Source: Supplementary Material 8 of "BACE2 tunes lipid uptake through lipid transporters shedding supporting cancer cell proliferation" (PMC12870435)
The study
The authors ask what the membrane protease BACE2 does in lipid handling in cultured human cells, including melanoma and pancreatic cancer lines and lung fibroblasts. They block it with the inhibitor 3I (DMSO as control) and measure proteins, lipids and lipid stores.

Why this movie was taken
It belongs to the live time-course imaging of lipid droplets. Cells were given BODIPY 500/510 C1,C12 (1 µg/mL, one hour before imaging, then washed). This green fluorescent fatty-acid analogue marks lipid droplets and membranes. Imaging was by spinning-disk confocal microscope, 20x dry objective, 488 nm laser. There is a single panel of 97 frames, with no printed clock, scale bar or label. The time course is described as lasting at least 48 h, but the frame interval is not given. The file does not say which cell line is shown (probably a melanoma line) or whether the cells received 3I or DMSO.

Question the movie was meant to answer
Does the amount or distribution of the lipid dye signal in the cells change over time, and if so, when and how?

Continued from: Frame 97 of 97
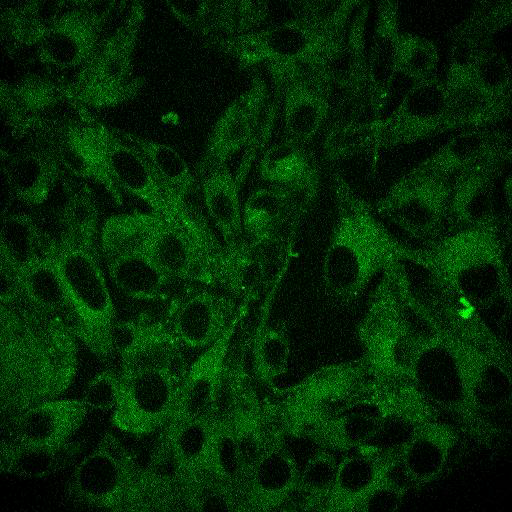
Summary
Cells normally partition imported fatty acid between membranes and neutral-lipid droplets, and lipolysis or lipophagy can return stored lipid to membranes or oxidation. Here the cells held a limited BODIPY pulse and lost most bright stores while they migrated, contracted and divided. At frame 1 many cells had bright puncta, most densely the large lipid-rich cell. Outside that cell, bright puncta fell to about half by frame 10 and a quarter by 25, then declined slowly. The lipid-rich cell kept most of its store to about 29, lost about half its brightest puncta by 31 and most by 49, with a small rebound at 50–55. It rounded up at 61–62 and divided at 72, passing diffuse dye and fine puncta to both daughters. Divisions are also seen at 3–5 and 9–11, and two more probable ones at 51–62 and 57–64. Diffuse, probably ER-rich, signal persisted while the cell-covered area grew from about 46% to 73% of the field. The interval is not given; roughly 30 minutes is inferred from 48 h, putting frames 25, 60 and 97 near 12, 30 and 48 h.

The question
Yes for distribution, but only partly for amount. The cells shift from puncta plus diffuse dye to mainly diffuse dye: bright puncta per cell area fall about 75% by frame 25 and over 90% by 97, while typical diffuse signal in cells changes little. Most loss comes early, and the lipid-rich cell lags. Because diffuse dye in that cell stays steady while its puncta fade, bleaching alone is a poor explanation. Lipolysis with transfer to membranes fits, as do dispersal into unresolved droplets and loss from the section; the reversals at 50–55 and 88–92 show that position matters. Division dilutes stores, but the main early loss precedes most of the divisions seen. Total lipid was not measured. The study's other live movie, also without a stated treatment, shows sparser cells whose bright puncta per cell area fall more slowly, about 20% by frame 25 and 60% by 97. Density and treatment may both differ, so no BACE2 effect can be judged.

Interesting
The lipid-rich cell held far more lipid than its neighbours, kept it longer, and divided after its stores thinned. Stored lipid might supply membrane for growth and division, or the link may be chance. Confidence is high for the sequence and low for the link. Track many cells in z-stacks with a cell-cycle reporter, with and without a lipase inhibitor.

Mitotic rounding looks longer later: about two frames in the two early divisions, but roughly five to ten in the three later ones. Light at 488 nm can prolong mitosis, which normally takes under an hour (PMC10620154); drug or crowding could also do so. Confidence is moderate for the lipid-rich cell and low for the trend. Chromatin-labelled cells at several light doses, with and without 3I, would test it.

A very large, smooth-edged body at the left edge persists from frame 1 to 97 with stippled dye and usually no clear nucleus; an oval nucleus near its upper margin at 36–42 may be its own or a neighbour's. It could be a polyploid giant cell, a fused cell, or a thick cell sectioned away from its nucleus. Confidence is moderate that it persists and low on its identity. DNA and membrane stains with z-stacks would decide.

The bright lower-right body outlasts most puncta and changes shape. It shrinks to a faint dot on the same nuclear rim at 66–69 before a bright body is seen there again by 72, which favours one body leaving and re-entering the section. It may be an engulfed fragment holding undigested lipid. Confidence is moderate for continuity and low for identity. LAMP1, perilipin and viability markers would test this.

